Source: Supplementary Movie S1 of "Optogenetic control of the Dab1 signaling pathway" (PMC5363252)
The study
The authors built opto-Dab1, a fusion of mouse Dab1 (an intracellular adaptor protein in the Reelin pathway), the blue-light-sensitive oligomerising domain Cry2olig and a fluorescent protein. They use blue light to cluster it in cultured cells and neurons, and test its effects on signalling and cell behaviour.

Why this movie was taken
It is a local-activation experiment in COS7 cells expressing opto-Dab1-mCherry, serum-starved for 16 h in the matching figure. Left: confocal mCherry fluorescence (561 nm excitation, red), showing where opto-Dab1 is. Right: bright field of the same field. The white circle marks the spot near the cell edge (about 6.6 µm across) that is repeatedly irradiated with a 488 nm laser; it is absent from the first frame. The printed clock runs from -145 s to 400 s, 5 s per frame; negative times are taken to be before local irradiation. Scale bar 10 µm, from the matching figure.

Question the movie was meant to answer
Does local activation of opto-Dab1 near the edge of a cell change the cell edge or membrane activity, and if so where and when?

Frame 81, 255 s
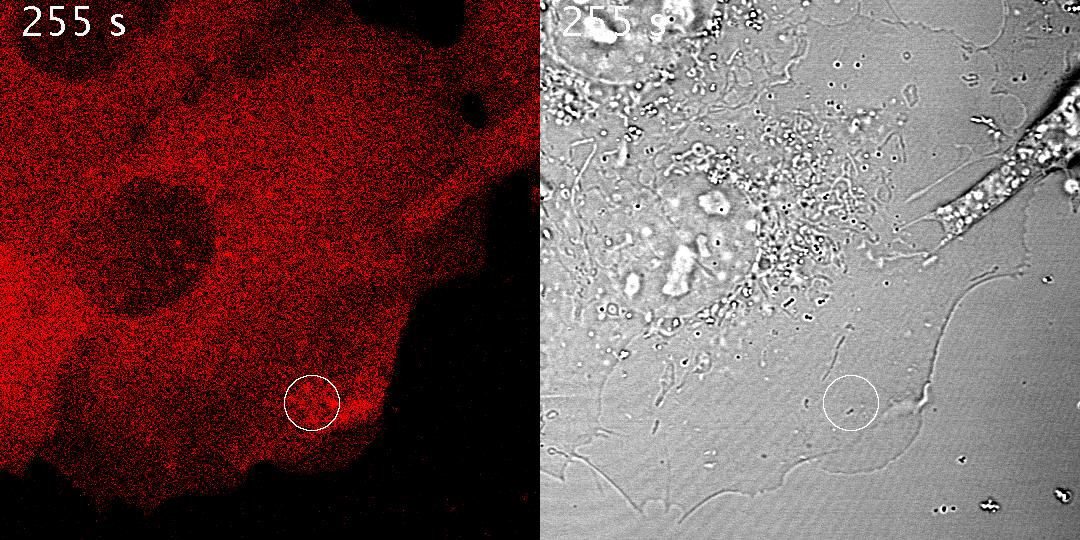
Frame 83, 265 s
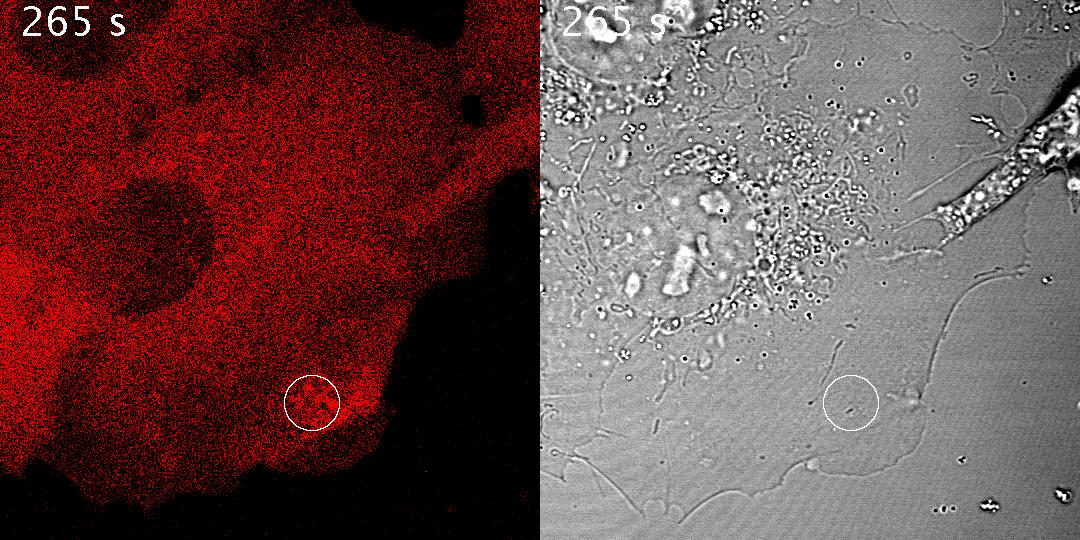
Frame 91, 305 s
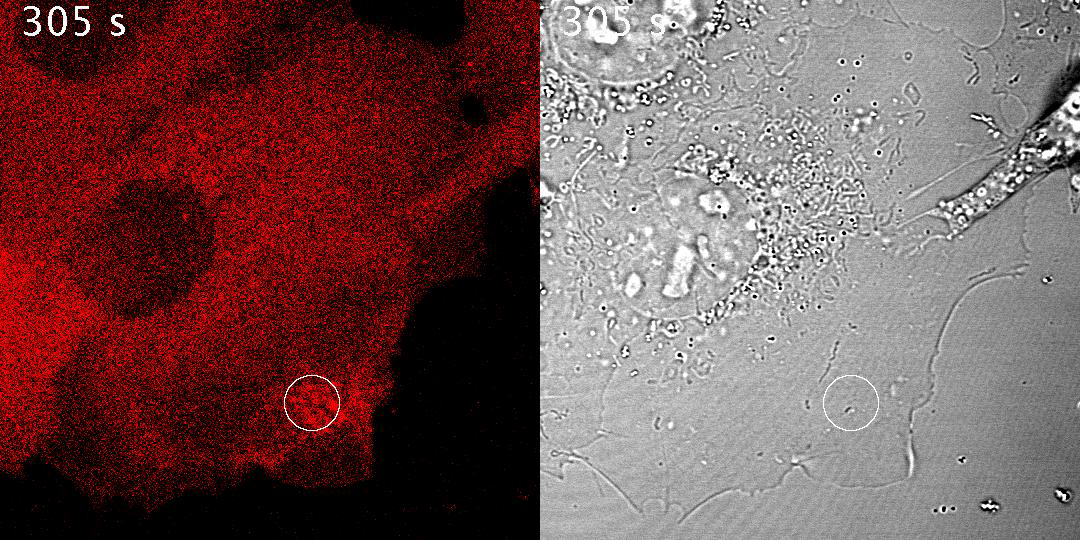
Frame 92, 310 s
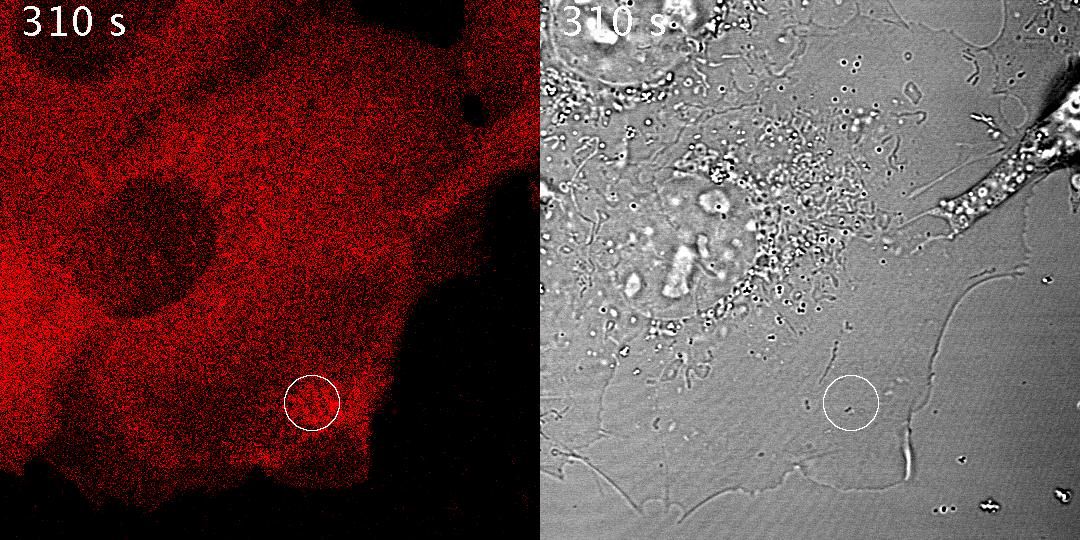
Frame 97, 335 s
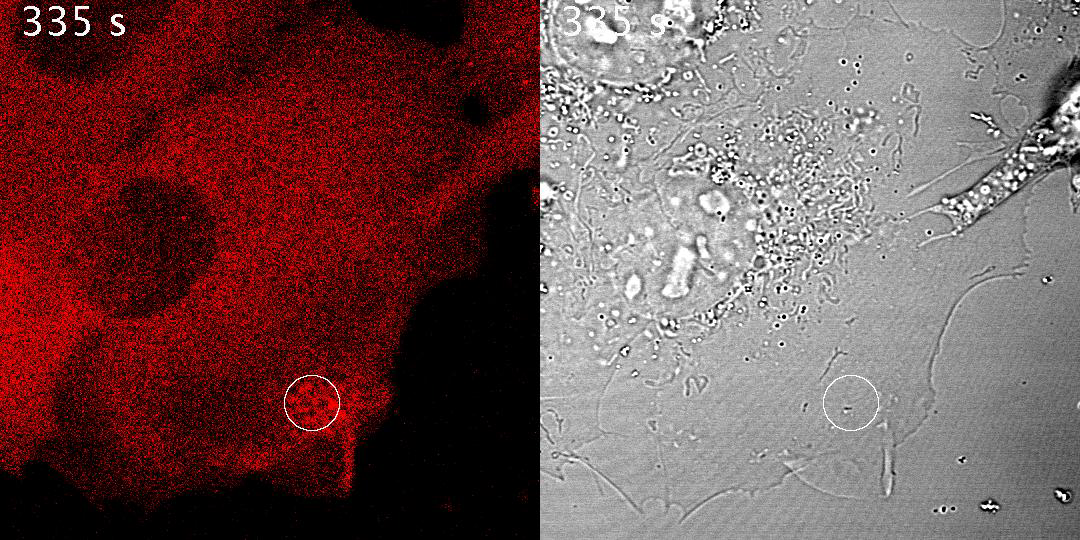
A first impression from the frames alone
Opto-Dab1 patches and dark gaps keep nearly fixed positions while membrane folds and flows around them. Seen: bright patches separated by small dark gaps keep much the same arrangement for two minutes or more, while the grain of the surrounding lamella changes every frame. Folds and a collapsing sheet move a few micrometres away. Inference: the clusters are probably tethered to ventral membrane, adhesions or a stable cortex and not carried by retrograde flow. Free cytoplasmic clusters would be expected to drift. A fixed light pattern within the spot could instead renew patches in the same places.

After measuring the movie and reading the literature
Light-made protein patches mostly hold their places
In two of three lit spots examined, patches of a light-clustered signalling protein kept the same overall arrangement for about two minutes, in one cell while a fold of cell surface swept past a few micrometres away, but nothing here shows that they are anchored.

What is missing comes first. No bleaching, actin or adhesion marker exists for these movies, and the one light-off sequence (S2) did not show clear persistence. Tethering therefore cannot be decided.

Opto-Dab1 is a cytosolic adaptor that blue light makes oligomerise and bind the plasma membrane. The first reader saw patches and gaps in the irradiated spot hold their arrangement for two minutes. In S1 this is right for the pattern as a whole. With the drawn circle masked, frames 77-105 correlate 0.87 between halves, and no such pattern exists before light. Low-texture unlit discs have a median of 0.25, though organelle-rich ones reach 0.876; what sets the spot apart is persistence together with contrast and appearance after light. Net displacement stayed within about 0.1 µm, where simulated drift of 0.15 µm/min would show. Meanwhile a fold swept 4.4 µm in 85 s, about 2.5 µm outside the circle.

The patches are not frozen. Correlation falls to 0.76 where a static simulation keeps 0.97, and single peaks shift by a median 0.27 µm, with a quarter of positions lost. The surround's changing grain is partly shot noise, and patches just outside the circle persist too.

Two of three spots behave this way. The signalling-dead 5F cell (S3) holds its pattern (0.83), but it does not ruffle, so only one cell shows patches staying beside moving membrane. S2 does not repeat it: its pattern correlates weakly even with light on, in a moving cell with focus jumps.

A laser-pattern artefact is unlikely: S1 and S3 patterns do not match when aligned on the circle, and patches extend beyond it. It is not closed, because light was on throughout the measured S1 and S3 frames. The 5F cell suggests that phosphosite-dependent anchoring is unnecessary (n=1). Stillness itself needs no tether: LAT condensates on bilayers without actin diffuse at 3e-5 to 8e-5 µm²/s. The same study gives 1e-4 to 3e-4 in active actomyosin, so our apparent 2e-4 does not discriminate (PMC6624021). CRY2olig with no added membrane-binding partner slowly diffuses from the lit site (PMC9418249). I favour slow membrane clusters that grow in place, at about even odds; adhesion, cortical or receptor anchoring and membrane topography remain open.

The paper shows the puncta (Figs 1d, 2f, 3b) and this cell (Fig 4a), but in what I examined does not analyse their position or mobility. It is a modest, unreported property of a reported structure.

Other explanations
1) Anchored to adhesions, cortex, receptors or a pre-existing layout (first reader), about 30%. For: no net drift, fixed gaps. Against: no matching structure seen by eye in bright field (not quantified); no red pattern before light; one 5F cell also holds its pattern, so phosphosites appear unnecessary (n=1). PTB-mediated anchoring not excluded.
2) Laser pattern renewing patches in fixed places, about 5%. Against: S1 and S3 patterns aligned on the circle do not match (zero-shift NCC -0.19, best 0.18; rotation null best 0.13-0.35); patches outside the circle persist (0.78, 0.77). For: light was on in all S1 and S3 frames analysed; S2 showed no clear dark persistence. No dye-film profile exists.
3) Topography or focus: patches are ventral membrane in focus, gaps raised or excluded zones, about 13%. Not separable without a membrane marker; contrast falls in frames 106-110.
4) Free cytoplasmic clusters, about 1%: no net displacement in 125 s.
5) Noise or overlay artefact, below 1%: ring masked, reliability 0.97, absent before light.

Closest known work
PMC5363252 (opened; source): same puncta, no positions over time. Nearest on the mechanism: PMC6624021 (opened, passages): membrane LAT condensates without actin mostly immobile or confined, D 3e-5 to 8e-5 µm²/s; in active actomyosin 1e-4 to 3e-4; those with Nck/WASP bind and move with actin. Different protein, largely reconstituted. PMC9418249 (opened, passages): local CRY2olig-mRuby3 clusters, no added membrane-binding partner, slowly diffuse from the lit site; opto-Dab1 patterns here mostly stay. PMC5482817 (opened, passages): CRY2/CRY2olig cluster kinetics; no membrane-cluster mobility in passages read. PMC2916832 (abstract only): transient Ras nanocluster immobilisation. Left as new: a measurement of positional persistence of opto-Dab1 patches in two cells, one beside a moving fold.

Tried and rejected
A check failed (missing module). A check's controls included nuclear borders (correlations to 0.65); redone with contrast and low-texture lamella (18, 26). S1/S3 laser-pattern match rejected (18). Stage drift rejected (35). Exactly static pattern rejected: the real one slowly remodels (35). S2: persistence not found with light on or clearly off (26, 35). Flow inside the spot not measurable without an actin marker; only the fold outside was tracked (27). Earlier wording that the spot beats every control was too strong: one broader-set disc reached 0.876 against 0.874.

